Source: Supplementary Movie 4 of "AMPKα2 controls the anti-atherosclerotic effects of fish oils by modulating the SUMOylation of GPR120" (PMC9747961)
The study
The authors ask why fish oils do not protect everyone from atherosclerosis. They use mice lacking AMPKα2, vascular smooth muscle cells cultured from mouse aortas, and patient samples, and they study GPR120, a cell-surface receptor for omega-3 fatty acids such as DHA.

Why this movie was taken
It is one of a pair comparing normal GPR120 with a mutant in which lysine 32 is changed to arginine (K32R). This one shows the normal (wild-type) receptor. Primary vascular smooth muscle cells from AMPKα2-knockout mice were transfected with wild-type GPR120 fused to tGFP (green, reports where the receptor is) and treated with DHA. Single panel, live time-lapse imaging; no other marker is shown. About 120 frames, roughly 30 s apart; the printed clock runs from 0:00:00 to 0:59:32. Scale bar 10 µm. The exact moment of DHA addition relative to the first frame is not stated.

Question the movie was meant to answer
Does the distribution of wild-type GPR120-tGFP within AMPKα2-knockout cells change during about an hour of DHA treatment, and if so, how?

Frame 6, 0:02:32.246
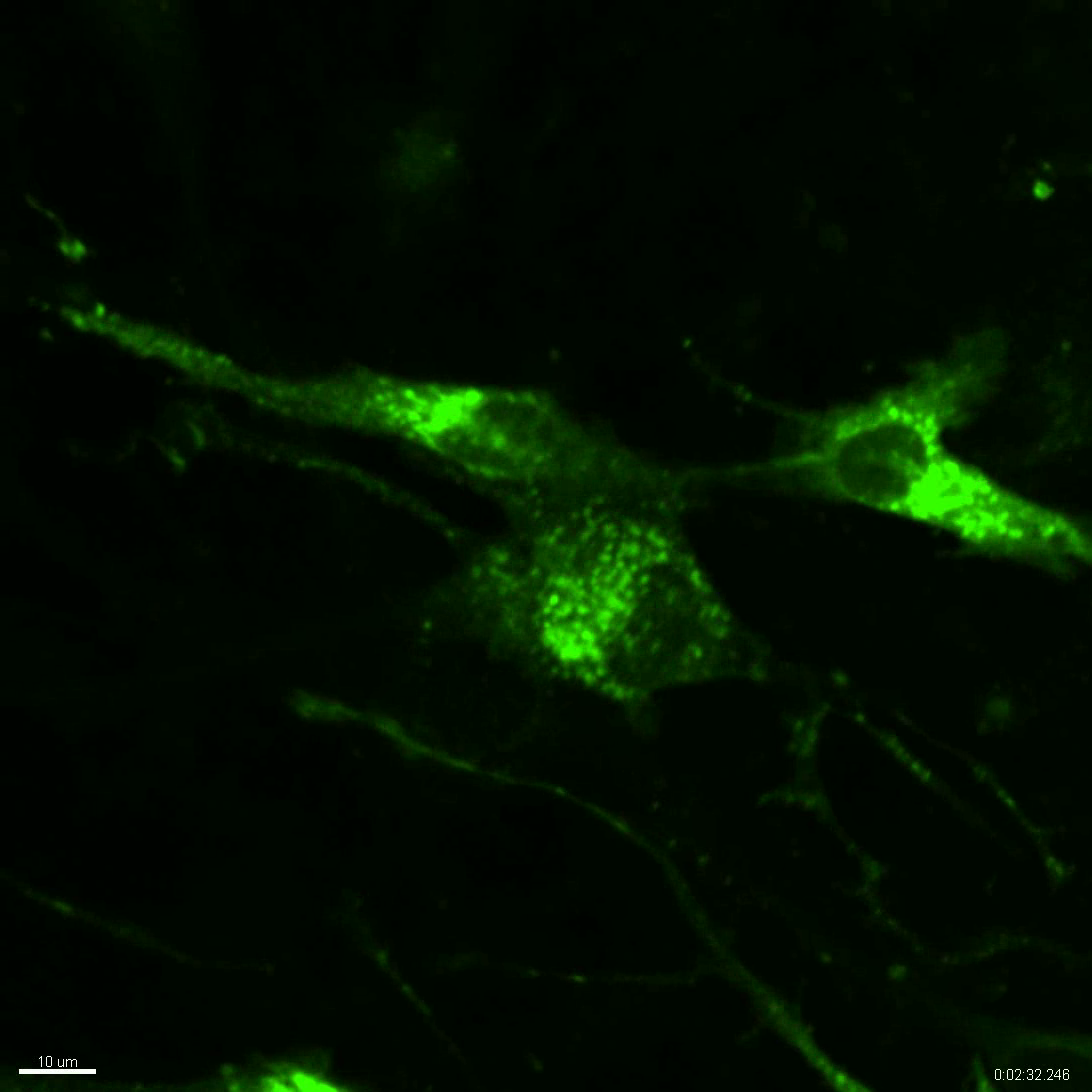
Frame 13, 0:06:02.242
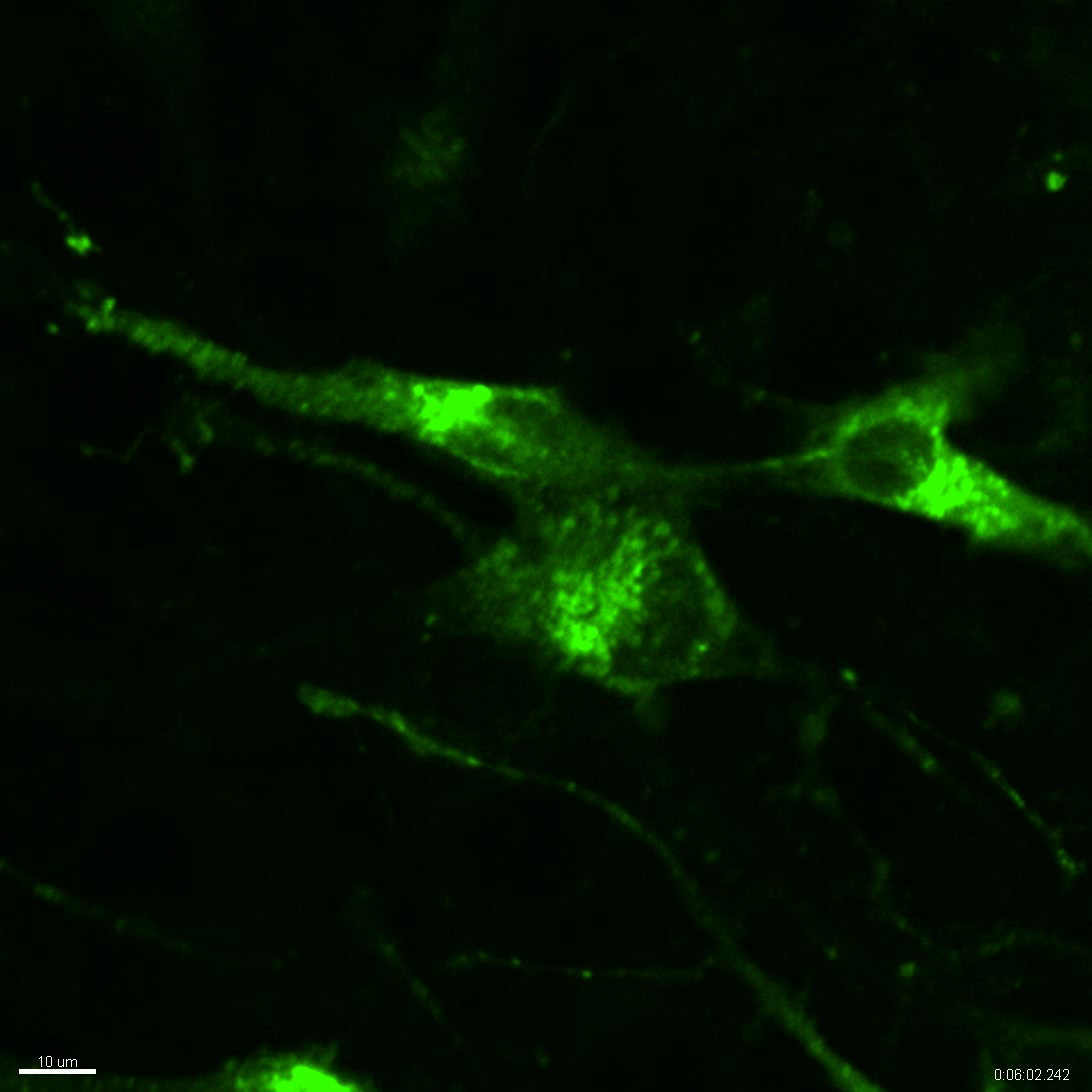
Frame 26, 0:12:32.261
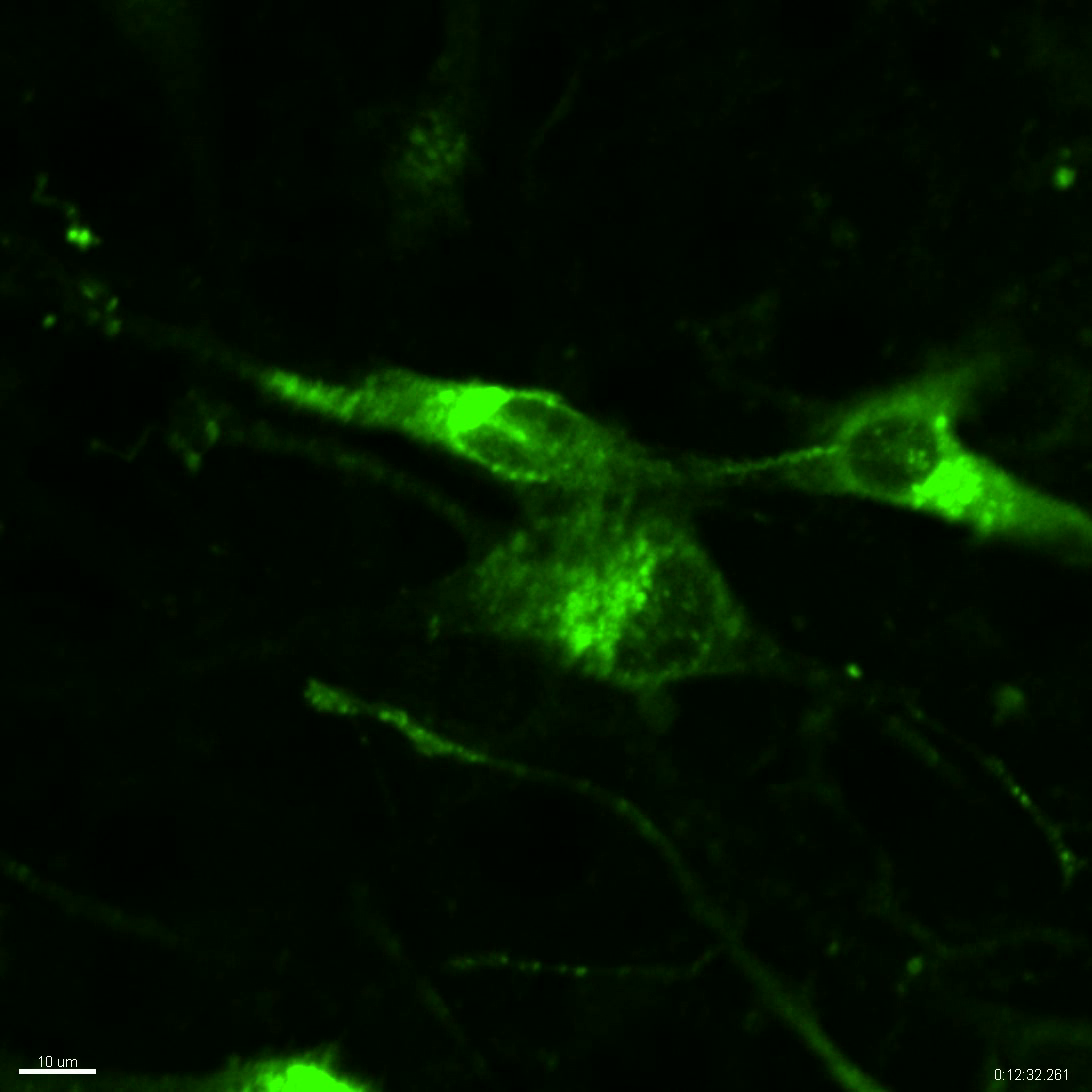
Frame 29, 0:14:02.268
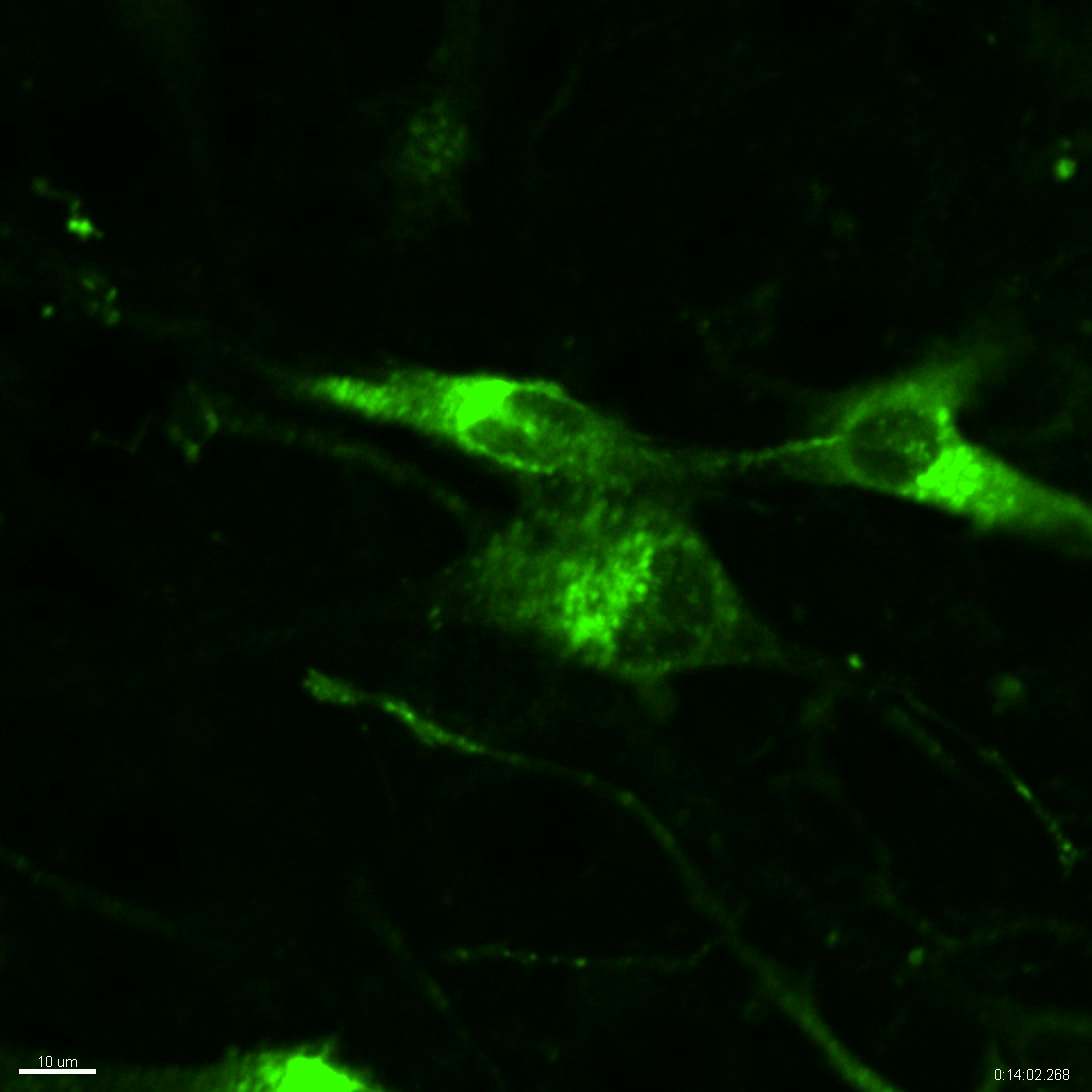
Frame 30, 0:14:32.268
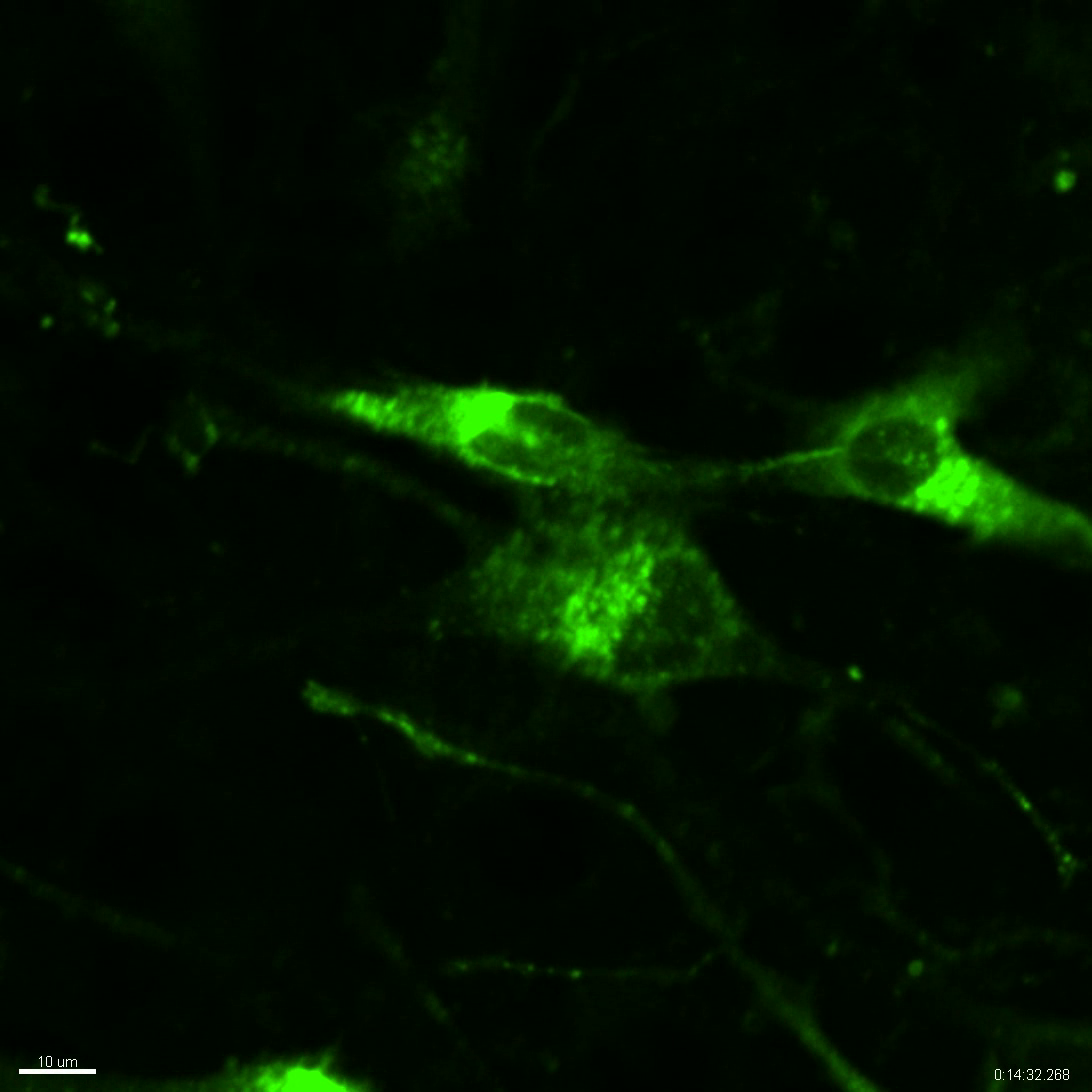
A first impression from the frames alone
Two shape-stable cells lose peripheral receptor puncta in the first quarter hour while keeping juxtanuclear receptor. Seen: distinct GPR120-tGFP puncta in the right-hand arm give way to haze, and the arm loses about a third of its signal (earlier notes) while signal over that cell's nucleus holds. The central cell blurs at its outskirts but keeps its cluster. Neither regains the puncta. Inference: uniform bleaching cannot explain this, so inward endosome traffic, local receptor turnover or a tilted focal plane remain. This is the change closest to the question the movie was made to answer.

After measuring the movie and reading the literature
Receptor spots fade, probably as focus drifts
Bright receptor spots in the arm of one muscle cell blur and fade in the first 15 minutes, but elsewhere in the field other structures blur or sharpen on a similar schedule, so a drifting focal plane is the likeliest cause, although at least one spot truly travels inward later.

No stack, volume marker, vehicle control or DHA time exists for this movie, so the cause of the change cannot be tested directly. What follows is a best judgement for one arm of one cell.

Seen: in 1 of the 2 cells named, distinct GPR120-tGFP spots give way to haze. From frame 6 to 29 the right-hand arm loses 37% of its mean signal and about two thirds of its fine detail, while signal over the nucleus falls 7%. The first reader's "about a third" is right. The store is not kept intact: it falls 23%, with clipping. The central cell blurs, but its outskirts keep their mean and spot number.

A focus shift is the likeliest main cause, about 65%. Other structures lose and gain detail at the same time: away from the somata, 21 of 78 tiles fall strongly and 23 rise. A faint cell at the top turns from a smooth blob into puncta and nearby beads sharpen, while a branched process blurs. Because trends correlate trivially, I compared frame-to-frame changes with the arm: 2 of 3 distant faders follow it and 2 of 3 distant sharpeners oppose it significantly. Bleaching, degradation or compression alone would not do that.

Several measurements go the other way. Two of those six structures are not significant, nor are three of six in the shorter window. The central outskirts do not follow the arm. Movie 1 and Movie 5 also have rising and falling tiles, so the mixture is not specific to defocus. Above all, real transport exists: in frames 42-48 one spot runs from the arm's tip to near the store and stays visible, and around frames 12-14 another appears to step inward. Part of the arm must therefore have stayed near focus. Within the window most traces fade roughly in place, but some clearance by inward carriers remains possible.

The change is not a regular response: 0 of the 2 other movies that could test it show it. Movie 2, nominally the same receptor, genotype and treatment, keeps its spots through frame 29.

In the passages read, the paper does not report the loss; it describes persistent perinuclear receptor, one early still (Fig. S4F) and a roughly unchanged wild-type membrane fraction (Fig. 5E,F). The nearest work I opened, PMC5207144, shows agonist-driven FFA4 internalisation in HEK cells.

Verdict: mostly an imaging effect, probably; nothing new is established. Peripheral signal measured from this single plane would be open to the same bias.

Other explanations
1. Inward traffic of receptor vesicles, possibly with DHA (about 13%). For: one clear inward run at frames 42-48 and one apparent step at frames 12-14; agonist internalises this receptor in other cells. Against: within the window most arm traces fade roughly in place, the store loses 23% (but clipped), the central cell keeps its spot number, and Movie 2 keeps its puncta.
2. Local degradation or bleaching (about 10%). For: arm falls more than nucleus, no recovery. Against: other structures sharpen and brighten meanwhile; uniform bleaching cannot do both.
3. Arm thinning, contraction or change of height (about 10%, may contribute). For: the fringe vanishes and a neighbouring cell contracts. Against: 2 of 3 distant faders follow the arm frame by frame.
4. Compression alone (about 2%). Frames 1-6 are block-coded; the arm keeps changing afterwards.

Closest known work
PMC5207144 (opened, passages): nearest. Mouse FFA4-eYFP in HEK293 cells internalises rapidly and extensively with TUG-891, largely through arrestin2/3. Same receptor; different cells, ligand and direction of evidence: surface receptor goes in, whereas here existing arm spots blur.
PMC4140278 (opened, passages): human FFA4-eYFP internalisation scored as MORE internal spots.
PMC5943362 (opened, passages): thermal drift and 3D cell motion defocus time-lapse movies; same kind of artefact, bright-field yeast.
PMC9747961 (source; opened, passages): persistent perinuclear receptor.
Left as new: nothing established; one late inward-moving spot is ordinary vesicle movement.

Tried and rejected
My first draft said no inward traces exist in the arm. A sharper kymograph and close crops showed that this was too strong; I withdrew it and lowered the focus explanation from 80% to 65%. Whole-frame registration was jumpy, so regions were tracked locally; the right-cell track still has frame jumps of several pixels in y. The normalised HF curve of the lower-left line was discarded as its mean is near background. Arm peak counts (3 to 11) are too few to carry the claim. Movie 1 fixed boxes fail. Half-change frames agree loosely: arm 14, branched 12, beads 12, upper cell 17, short line 20. Literature searches found no GPR120 spot-loss report in vascular smooth muscle, from titles and abstracts.

